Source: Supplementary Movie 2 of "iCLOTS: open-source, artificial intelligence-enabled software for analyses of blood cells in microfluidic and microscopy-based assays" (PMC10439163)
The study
The authors present image-analysis software for blood cells in microscopy and microfluidic assays. One application measures the velocity of dense cell suspensions under flow and how it varies across a channel.

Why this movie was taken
It demonstrates the velocity application on human whole blood, from a healthy control (top, cyan) and a patient with sepsis (bottom, red). Blood was pumped by syringe through a straight, BSA-coated channel (10 µm tall, 70 µm wide); the matching figure gives a shear rate of 350 per s and ×20 magnification, probably the same here. Grey: high-speed video of the blood. Coloured lines: computed paths of intensity patterns, typically groups of cells, followed from one frame to the next; they are not a stain. Above each video, velocity is plotted against time (axis 0 to 3 s); at right, against channel position. Velocity axes run from 450 to 750 µm/s. Whether the time plot shows mean or maximum velocity is not stated. No scale bar.

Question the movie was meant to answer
How fast does each blood sample flow, over time and across the channel, and do the two samples differ?

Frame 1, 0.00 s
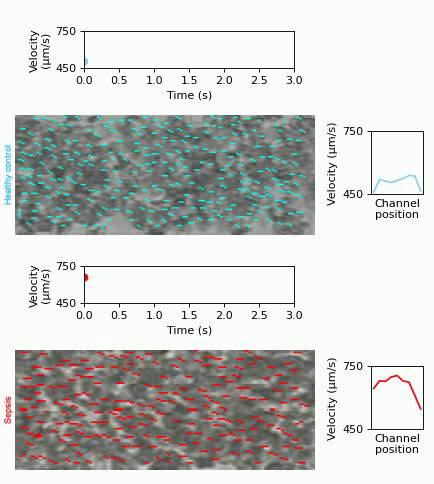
Whole blood is being pushed through a channel only about one red cell diameter deep and several cells wide. Red cells, by far the most numerous cells in blood, form the dense mottled texture; white cells and platelets cannot be picked out here. Red cells normally deform and slide past one another, while plasma proteins such as fibrinogen promote their reversible clumping. Sepsis is known to stiffen red cells, raise fibrinogen and activate white cells, any of which could alter flow, so the experiment asks whether the two samples move differently.

Both samples are already flowing. The control cells start near 505 µm/s and the sepsis cells near 660 µm/s, with longer displacement lines. Each starting value sits below its profile's peak, so the time plot probably shows a mean. Both suspensions travel partly as a plug: the cells slow toward the walls but keep most of their peak speed. Crowded red cells can blunt a profile, but so can a wide, shallow channel, where the floor and ceiling provide most of the drag. The sepsis profile is lopsided, and the control has a pale, cell-poor pocket, probably plasma, along one wall. Because a syringe drives the flow, faster sepsis blood need not be less viscous; pump delivery or hematocrit could also contribute.

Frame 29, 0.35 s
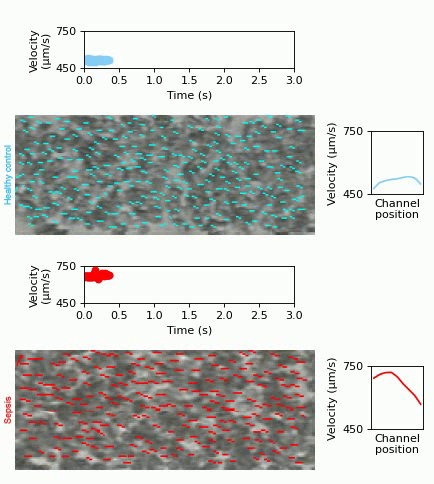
Both bloods keep flowing steadily, and the gap between them holds: control cells stay near 510 µm/s, sepsis cells mostly near 660-680 µm/s. If the view spans the 70 µm channel, both streams have moved about one field length or more, so the difference persists with largely new cells and does not come from one chance clump.

The sepsis trace briefly jumps to about 715 µm/s, then dips to about 640 µm/s. During the jump the cell pattern itself moves only about 3-4% farther per frame, for two frames, and during the dip it does not slow. Mistracking, visible as crossed tracks, therefore explains the dip and much of the jump; a small pump pulse or uneven frame timing could explain the rest. A sticking and releasing aggregate is not needed, and no arrested cells are visible.

Sepsis cells still move much more slowly along one wall (about 570 µm/s, against a 720 µm/s peak). The displacement of the cells shows the same imbalance, so it is real, which suggests uneven cell packing or channel geometry. The profiles have smoothed, probably because they average over time, so their early kinks were likely noise. The control's plasma pocket has washed away, but pale gaps recur at its edges, consistent with patchy cell depletion near the walls.

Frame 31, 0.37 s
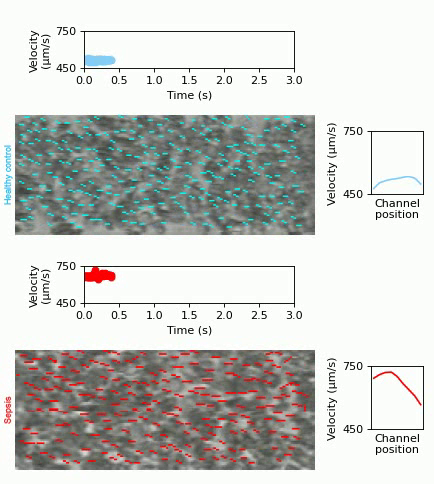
Both bloods keep flowing without a visible change of state. In 25 ms the cells travel about 11 µm in the control and 17 µm in the sepsis blood, if the view spans the channel width, or roughly one and a half to two red cell diameters. Pale gaps and darker cell clusters shift downstream by about that much while staying recognisable. Neighbouring red cells are therefore carried largely together, with little rearrangement on this timescale. That fits the partly plug-like flow, but brief cohesion does not show that the cells are adhering to one another. The control's pale gaps along the walls also drift with the stream, so they are probably moving pockets of plasma rather than fixed features.

Control cells hold near 510 µm/s and sepsis cells near 665-675 µm/s, a dip no larger than earlier flicker. A few sepsis tracks run steeply across the channel near the ends of the field, which is implausible for cells in straight flow, so mistracking gains weight as a source of brief fluctuations in the sepsis trace.

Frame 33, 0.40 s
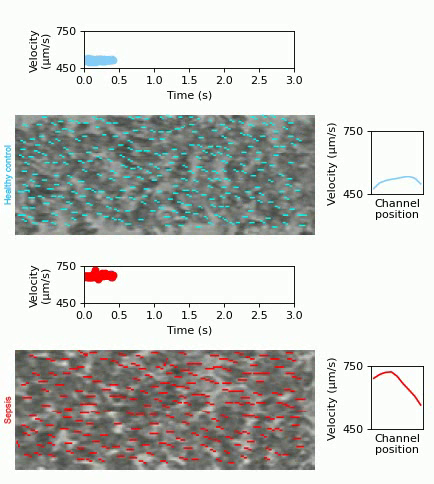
Both bloods keep flowing without a change of state: control cells hold near 510 µm/s and sepsis cells near 670 µm/s. The slight sepsis dip seen just before has already recovered, so it was flicker rather than the start of slowing, as cells jamming or sticking might cause.

In the sepsis blood, a branching pale gap between darker cell groups can be followed downstream for roughly 15-20 µm. If the view spans the 70 µm width, that matches the plotted speed, so the red cells and the plasma between them are moving together at about the measured rate. The gap stays recognisable but its edges shift, as expected if cells deform and slide slightly past one another; reversible clumping could look the same at this resolution.

Steep sepsis tracks appear and vanish within a frame, now inside the field too, which supports mistracking over real sideways motion. The unchanged profiles add no independent evidence of steadiness if they are time averages.

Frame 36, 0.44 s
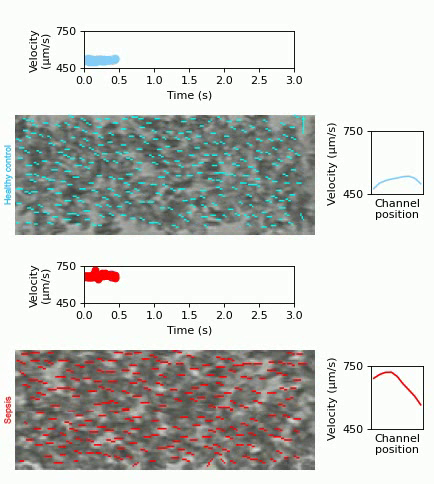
Both bloods keep flowing without a convincing change of state. Control cells appear to speed up slightly, from about 510 to 520 µm/s, while sepsis cells ease from about 670 to 660 µm/s. Both shifts are within earlier flicker, and the gap between samples remains wide.

The control rise coincides with a track running straight across the flow, several times longer than its neighbours, beside a pale, cell-poor pocket at one wall. Cells in straight laminar flow should not move sideways that fast. Probably the plasma there offers too little texture to follow, so the software matched the wrong cells. One such track could account for part of the rise, though a small pump fluctuation could also contribute. Mistracking therefore affects both samples, not just sepsis.

In the sepsis blood, a pale gap near the upstream end travels downstream, still recognisable, with the dark cell groups around it. The red cells still move largely together, and none visibly arrest.

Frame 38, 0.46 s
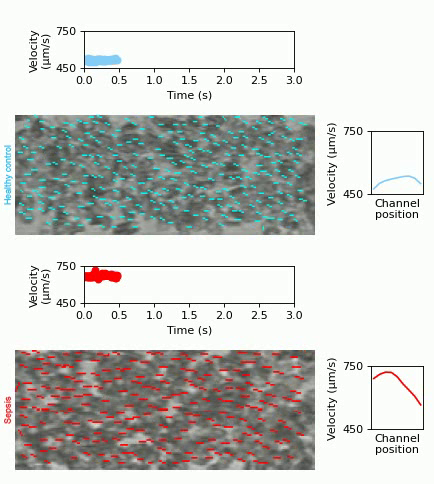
Both bloods keep flowing steadily, and the small opposing shifts of the previous interval have largely reversed: control cells ease back to about 515 µm/s and sepsis cells recover to about 665 µm/s. The control's dip coincides with the loss of its long cross-stream track, which supports mistracking as part of the earlier rise, though pump fluctuation remains possible.

In the sepsis blood, a pale gap, probably plasma, lies across the stream between dense red cell groups. It moves downstream by about 20 µm, if the view spans the channel width, and keeps roughly the same orientation. Strong shear between neighbouring streamlines would tilt it quickly, so the cells on either side must be moving at similar speeds here. This is local, visible support for plug-like flow, independent of the plotted profile, but it does not separate crowding or clumping from the effect of the shallow channel.

Pale pockets still border the control's walls, and no cells visibly arrest in either sample.

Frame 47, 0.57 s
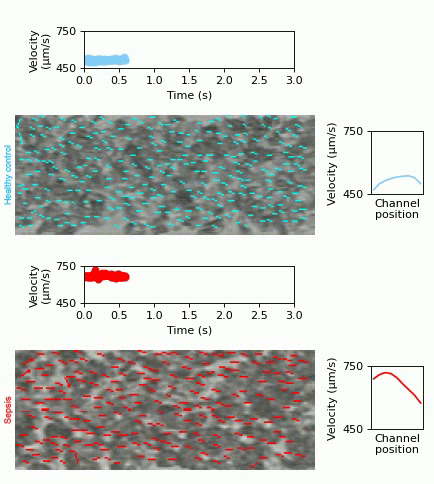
Both bloods keep flowing without a convincing change of state. Sepsis cells hold near 660-665 µm/s. The control briefly reaches about 525 µm/s as long cross-stream tracks appear at the field's upstream end, so this small rise is probably partly mistracking. Similar tracks in the sepsis blood leave its trace flat, so such errors do not always shift the plotted value.

In the sepsis blood, a compact pale pocket in midstream, probably plasma, travels about 55-60 µm in some 80 ms, if the view spans the channel width. That is roughly 700 µm/s, an independent check on the plotted mid-channel speed. Its outline frays as it moves, consistent with surrounding red cells deforming and shifting slightly while being carried together.

More pale gaps now separate darker cell groups upstream in the sepsis blood. Local cell packing therefore varies, but without a matching speed change or visible arrest.

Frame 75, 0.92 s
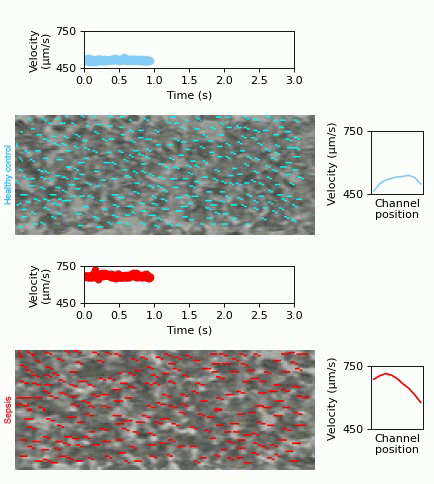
Both bloods stay in steady flow while most of the cells in view are replaced. At the plotted speeds, control cells travel about 180 µm and sepsis cells about 230 µm, at least one field length if the view spans the channel width. The speed gap therefore persists in another set of cells: control near 510 µm/s, sepsis mostly 660-670 µm/s.

The sepsis trace rises to about 690 µm/s near 0.7 s, then settles back. Steep cross-stream tracks accompany the rise, and the displacement of the cell pattern increases by no more than about 1%, so mistracking probably explains most of it. No cells visibly arrest. The pale gaps that divided sepsis cells upstream have washed through, leaving finer, more even packing without a lasting speed change.

Sepsis cells are still clearly slower along one wall, although cells along the faster wall begin to ease after about 0.8 s. The control profile is also skewed, more mildly and toward the opposite wall. If both runs share the same orientation, one fixed channel defect is a less likely cause of the sepsis asymmetry; uneven cell packing or differences between channels remain possible.

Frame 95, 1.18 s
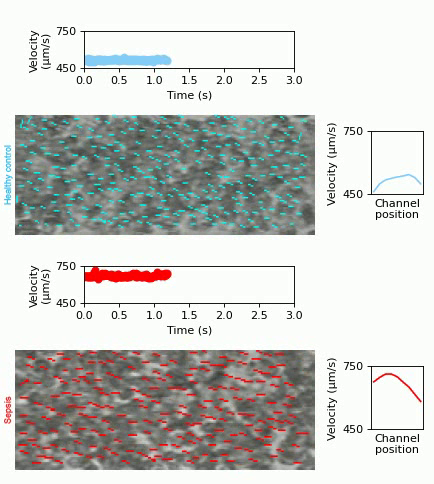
Sepsis cells redistribute their speed across the channel, and this flow becomes nearly symmetrical. Earlier, cells in the fifth of the channel along the fast wall moved at about 700 µm/s and those along the slow wall at about 590, if the view spans the channel width. By the end of this interval they move at about 650 and 625, while midstream cells have risen to about 755. The plotted profile shows only a little of this, with its fast side rounding slightly, because it behaves as an average over the whole recording so far.

More pale gaps, probably plasma, now lie near the formerly slow wall. Fewer red cells there could lower the local viscosity and let that side catch up; in other channels, velocity skews away from the side richer in red cells (PMC4065105).

The stream as a whole speeds up by about 2-3% from about 1.0 s, in the displacement of the cells as well as in the trace, which drifts from about 660 to 685 µm/s. Only the sharp peak near 1.05 s, with its crossed tracks, is probably partly mistracking. A small rise in pump delivery is possible. Control cells hold near 510-515 µm/s, and no cells visibly arrest.

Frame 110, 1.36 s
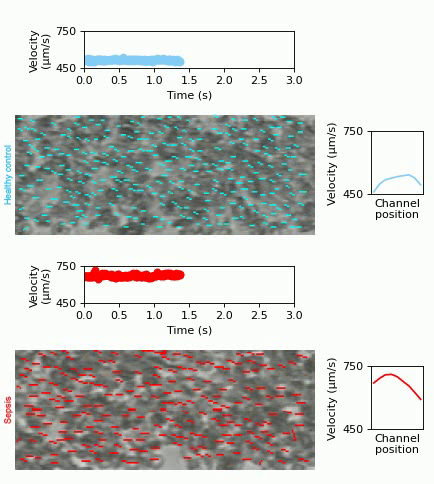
Sepsis blood holds its recent modest speed-up, staying near 680-685 µm/s, while control cells remain near 505-515 µm/s. The large pale gaps seen in midstream at the start wash downstream, but pale plasma-rich patches now collect along the formerly slow wall. Cells there move at about 670 µm/s, slightly faster than the roughly 645 µm/s along the opposite wall, if the view spans the channel width. The earlier imbalance has therefore reversed a little, although the averaged profile still looks lopsided. Fewer red cells at that wall probably mean less local drag. The overall speed does not follow the total amount of pale area in the same way, so a small change in pump delivery fits the speed-up better.

A smooth, rounded pale region, roughly 14-18 µm across, now travels along that wall, keeping its form as it moves downstream. It is probably a plasma pocket. A white cell, which lacks hemoglobin and is often pushed toward walls by red cells, is also possible, but no nucleus or clear membrane is resolved. Whatever it is, it moves with the stream, so it is not firmly adherent.

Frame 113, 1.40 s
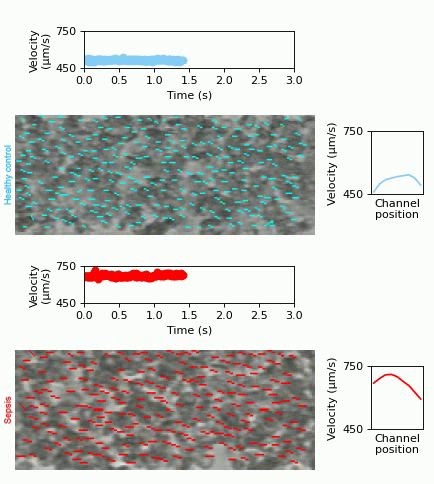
Both bloods keep flowing without a change of state: control cells stay near 505-515 µm/s and sepsis cells near 675-680 µm/s, so the modest sepsis speed-up persists.

The pale region along the sepsis wall is now more clearly a plasma pocket. As it moves downstream, it shortens along the flow by about a quarter and loses its smooth, rounded outline as dark red cells crowd its edges. A white cell would more likely keep its shape over such a short time, although tumbling or a focus change cannot be excluded.

The pocket travels about 28 µm in just under 40 ms, if the view spans the channel width, or roughly 750 µm/s. That is as fast as midstream features, even though it lies at the wall that was slow earlier. The plasma here does not lag behind the stream. This supports the view that a cell-poor wall region carries less drag, and that the low value still shown at one end of the averaged profile reflects the past rather than the present flow.

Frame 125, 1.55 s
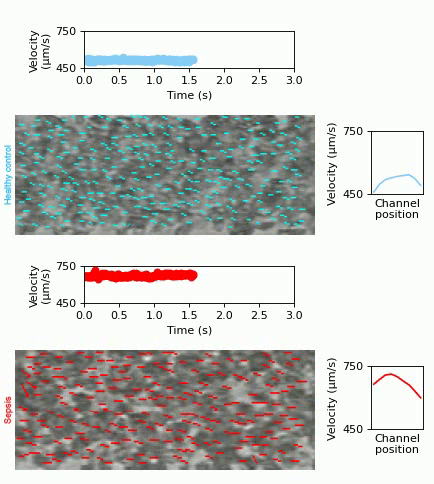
Both bloods keep flowing, control cells near 510-520 µm/s and sepsis cells near 680 µm/s. The sepsis trace rises to about 690 µm/s near 1.50 s, dips to about 660 about 25 ms later and recovers at once. The cells themselves also slow by about 2% at the dip, but they regain only part of it, so the rebound in the trace, which comes with cross-stream tracks, is probably partly mistracking. The recent sepsis speed-up may be ending here. The change is far too small to suggest cells jamming, and none visibly arrest.

A pale gap in the sepsis blood, probably plasma, lies about a third of the way across the channel, on the side that was faster earlier. It travels some 35-40 µm in about 50 ms, if the view spans the channel width, or roughly 750-800 µm/s. The earlier pocket at the opposite wall moved at a similar speed, so an off-centre peak is no longer supported. Cells along the formerly slow wall remain slightly the faster of the two wall streams. The gap widens and turns irregular as it moves, so neighbouring red cells rearrange somewhat while being carried largely together.

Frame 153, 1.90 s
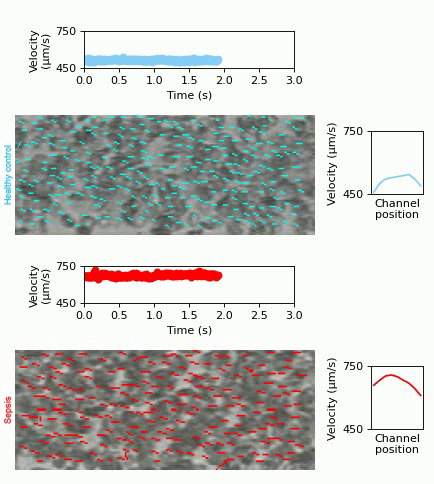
Sepsis blood has lost most of its recent modest speed-up. The trace peaks near 705 µm/s at about 1.65 s and then eases to about 675 µm/s, but the displacement of the cells shows no such peak and stays nearly level. With cross-stream tracks around it, the peak is therefore probably mistracking; the real slowing came at about 1.5 s, and drifting pump delivery could explain it. The speed-up was a slow fluctuation rather than a new steady state.

Control cells stay near 510-515 µm/s even as broad pale gaps, probably plasma, open between dark cell groups in midstream and along one wall. Local packing therefore loosens without clearly changing the overall speed, as might be expected when a syringe pump largely sets the flow.

A pale gap near mid-channel in the sepsis blood travels about 47 µm in some 60 ms, if the view spans the channel width. That is roughly 750 µm/s, slightly above the plotted peak. The two sepsis wall streams run at nearly equal speeds for part of this interval, and the old fast side regains a small lead toward its end. The averaged profile still looks more lopsided than the flow itself. No cells visibly arrest.

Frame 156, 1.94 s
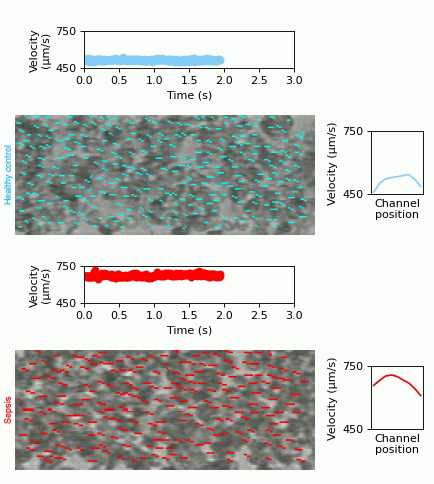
Both bloods keep flowing without a change of state: control cells stay near 510-515 µm/s and sepsis cells near 670-680 µm/s, so the sepsis decline has levelled off rather than continuing toward a slowdown.

In the sepsis blood, several pale gaps, probably plasma, at different distances from the wall advance by similar amounts. They move at roughly 650-750 µm/s, if the view spans the channel width, the slowest nearest the wall. The gaps' edges narrow and fray, but their spacing changes little, so red cells deform or shift locally while the suspension moves largely as a unit. A midstream gap in the control covers only about 18 µm, an independent sign that the speed difference is real.

A rounded, dark-edged body travels downstream along one control wall, partly cut off by the edge of the view. At about 20 µm across and mottled inside, it is larger than most white cells, so a group of red cells rimmed by plasma is more likely; no nucleus is resolved. The steep track beside it, near cell-poor plasma, is probably mistracking.

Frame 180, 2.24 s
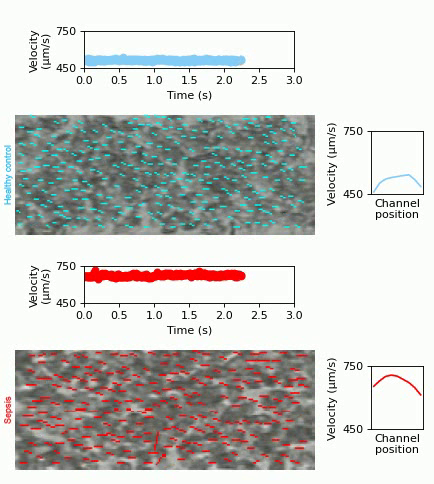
Both bloods stay in steady flow while most of the cells in view are replaced: control cells hold near 510-515 µm/s and sepsis cells stay within about 670-685 µm/s. The sepsis decline seen earlier therefore does not resume, which fits slow pump fluctuation better than developing obstruction. Sepsis cells along the two walls now move at nearly equal speeds, about 640 µm/s, so the early imbalance is absent here.

In the control, two broad pale gaps, probably plasma, one in midstream and one nearer a wall, advance together at roughly 440-490 µm/s, if the view spans the channel width, somewhat below the plotted speed. A branching gap in the sepsis blood covers about 65-70 µm in 100 ms, or roughly 650-700 µm/s. These gaps independently support the speed difference. They wash out and finer, more even packing follows in the control, again without a speed change.

The rounded outline near the control wall is gone within about 50 ms, so whatever it was, it was carried along rather than firmly adherent. Steep tracks beside a pale sepsis gap leave the plotted speed almost unchanged and are probably mistracking.

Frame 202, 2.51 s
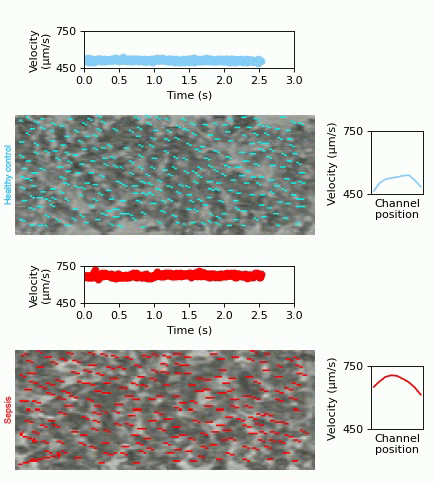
Both bloods keep flowing without a lasting change of state: control cells stay near 505-515 µm/s, while sepsis cells flicker between about 660 and 685 µm/s without a trend. The sepsis cells in view are largely replaced, so the speed gap again persists in new cells.

A compact, dark red-cell group in the sepsis blood, roughly a quarter of the way across, can be followed for about 130 ms. It travels about 85-90 µm, if the view spans the channel width, or roughly 650-700 µm/s, matching the plotted speed. Its longer persistence fits either reversible clumping, which fibrinogen could promote, or cells simply packed together where neighbouring streamlines move alike. It keeps pace with the stream, so any clump here is not obstructing flow.

In the control, pale plasma-rich pockets reappear along both walls and in midstream, again without slowing the cells. Brief steep sepsis tracks near the walls remain probable mistracking, and no cells visibly arrest.

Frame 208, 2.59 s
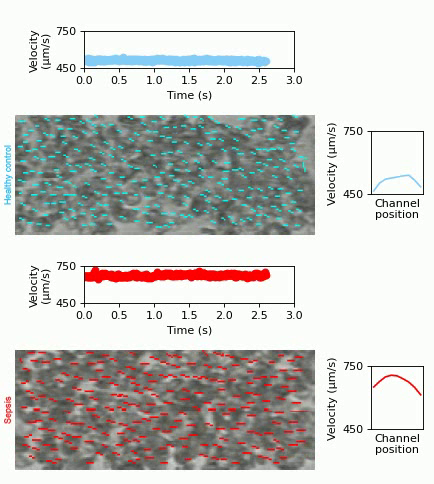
Both bloods keep flowing without a lasting change of overall speed. Control cells stay near 505-510 µm/s. The sepsis trace jumps to about 695 µm/s near 2.57 s, then returns to about 675 µm/s within roughly one frame. Steep tracks near the slower wall at the upstream end accompany the jump, and the cells' own displacement barely changes, so it is probably mistracking rather than an aggregate releasing or a pump pulse.

The sepsis stream has become lopsided again, as at the start: cells along one wall move at about 680 µm/s and those along the opposite wall at about 590, if the view spans the channel width. The two sides now look more evenly packed, with less extra pale plasma at the slower wall than when the two sides matched. This fits local cell packing shaping the profile, though it does not prove it.

A narrow pale gap near mid-channel, probably plasma, lies across the flow and travels about 26 µm in some 40 ms, or roughly 650-720 µm/s. It stays nearly perpendicular to the stream along its 15 µm or so, so neighbouring midstream cells share almost the same speed. This again supports a blunt core. In the control, plasma-rich pockets separate cells in midstream and along one wall. No cells visibly arrest.

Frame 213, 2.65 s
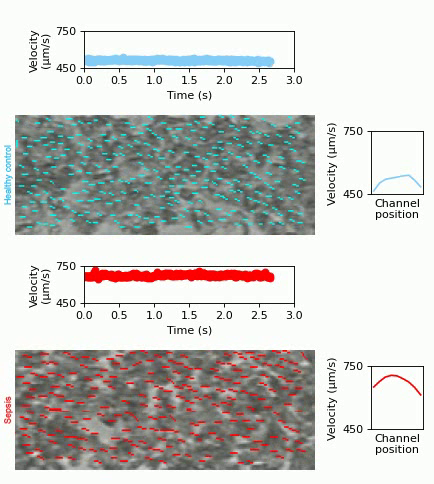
Both bloods keep flowing without a convincing change of state. Control cells stay near 505 µm/s, while sepsis cells ease from about 675 to 660 µm/s, which remains within earlier flicker.

A broad pale pocket, probably plasma, enters the sepsis field from upstream, about two-thirds of the way across the channel, and moves with the stream. It covers roughly 18-20 µm in some 25 ms, if the view spans the channel width, or about 700-800 µm/s. That is no slower than the plotted speed within the error of locating its edges, so this local loosening of the red cells neither blocks nor visibly delays them. The pocket stretches obliquely, and dark red-cell material then notches its edge. This fits cells deforming and shifting around plasma better than a white cell holding its own outline.

Steep tracks appear beside the pocket and elsewhere while the plotted speed falls slightly, so probable mistracking does not always raise the trace. No cells visibly arrest.

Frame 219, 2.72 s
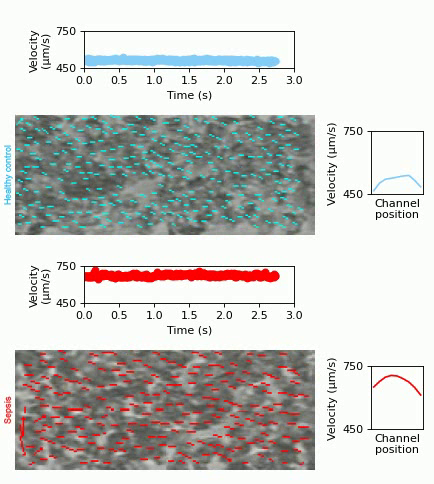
Both bloods keep flowing without a change of state: control cells stay near 505-510 µm/s, and sepsis cells recover from about 660 to 670 µm/s, so the preceding dip was again flicker.

The broad sepsis pocket, probably plasma, can now be followed for about 75 ms with the dark cell material at its edge. They travel together roughly 50-55 µm, if the view spans the channel width, or about 650-750 µm/s. Meanwhile the pocket thins and lengthens along the flow from roughly 20 to 30 µm. The modest speed differences in the plotted profile would stretch it by only a few micrometres. Shear between mid-depth and the slower floor and ceiling, or red cells squeezing in, probably contributes too.

A midstream pale gap in the control covers only about 35 µm, again supporting the speed difference. A long cross-stream sepsis track at the upstream end barely affects the trace and is probably mistracking. No cells visibly arrest.

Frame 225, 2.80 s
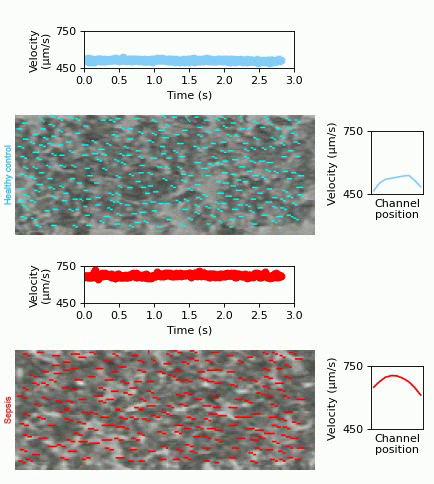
Both bloods keep flowing without a change of state: control cells stay near 510 µm/s and sepsis cells end near 670 µm/s, within their usual flicker. The broad plasma pocket in the sepsis blood is carried out of the downstream end, as expected at the plotted speed, and finer, more evenly packed red cells replace it. The stream as a whole neither slows as the pocket leaves nor settles at a new speed afterward, so a single pocket has no detectable effect on overall speed. The difference between the two sepsis walls eases again, to about 645 against 605 µm/s, if the view spans the channel width.

In the control, a midstream pale gap and the dark red-cell group just upstream of it move together about 35 µm in some 75 ms. That is roughly 450-475 µm/s, somewhat below the plotted speed. Their spacing is largely kept while the gap's outline changes, so healthy red cells also shift locally within a stream that moves mostly as a unit.

The long sepsis cross-stream track vanishes without a lasting speed change, and no cells visibly arrest.

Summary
A syringe pushes whole blood through a channel about one red cell diameter deep. Crowded red cells deform and shift locally while plasma-rich gaps travel among them. From 0 to 2.80 s, control cells hold near 505-520 µm/s and sepsis cells mostly near 660-685 µm/s on the plots, although the cells in view are replaced repeatedly. Sepsis blood speeds up by about 1-2% from about 1.0 to 1.5 s, in the motion of the cells as well as the trace, probably through pump fluctuation. Most sharper spikes accompany implausible cross-stream tracks, while the cells' own displacement changes little, so they are mainly mistracking.

Both samples move partly as a plug: cells nearest the walls keep most of the peak speed, and gaps lying across midstream keep their orientation. Crowding, clumping or the shallow channel could each cause this. Plasma pockets come and go without lasting changes in overall speed, and no cells visibly arrest. The sepsis speed profile does change: one wall stream is clearly slower until about 0.8 s, catches up by about 1.2 s, and lags again near 2.5-2.7 s. The plotted profile is a running average and hides most of this.

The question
The movie clearly shows that the sepsis recording flows faster, but only partly whether the samples differ. On the plots sepsis blood moves about 30% faster (means near 675 and 515 µm/s), and the traces never overlap. Averaged profiles at 2.80 s peak near 710 µm/s for sepsis and 540 for control, falling to about 610-655 and 465-485 at the edges. Following the cell patterns themselves, and assuming both views span 70 µm, gives about 695 and 450 µm/s, a gap nearer 50%. The direction is secure, but its size depends on the scale and on how the software measures control tracks, many of which slope sideways although the cells do not drift sideways. One donor per condition, with pump delivery and hematocrit unreported here, cannot attribute the difference to sepsis or show lower viscosity.

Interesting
The sepsis wall streams trade places. The fifth of the channel along one wall moves at about 590 µm/s, against 700 at the other, until 0.8 s; at 1.2-1.7 s it is slightly faster (about 665 against 635), and near 2.6 s it is slow again (590 against 680). Pale, cell-poor patches gather at that wall when it speeds up (correlation about 0.9 over time, though only a few swings). Velocity skewed away from the cell-rich side, through local viscosity, is reported in other channels (PMC4065105). The change is measured; packing as its cause is likely but unproven, since an obstruction out of view could shift both. Unaveraged profiles with measured local hematocrit and tracer beads would test this.

Pale pockets recur along the control's walls and are less prominent in sepsis: the palest tenth of the image fills 20-32% of the control's wall strips and 9-18% of the sepsis ones. Deformable red cells migrate from walls (PMC4065105), and stiffened ones can flow nearer them (PMC5681636); sepsis reduces deformability (PMC5618581). Hematocrit could also explain it, so my confidence is low. Matching hematocrit, measuring wall depletion and stiffening healthy cells would test it.

A compact sepsis red-cell group stayed recognisable for about 130 ms before 2.51 s. Coherent travel is fairly certain; clumping is a guess, since similar streamline speeds would suffice. Resuspending the cells in buffer with or without fibrinogen, at matched hematocrit and suspending viscosity, and comparing how long groups persist would separate these.

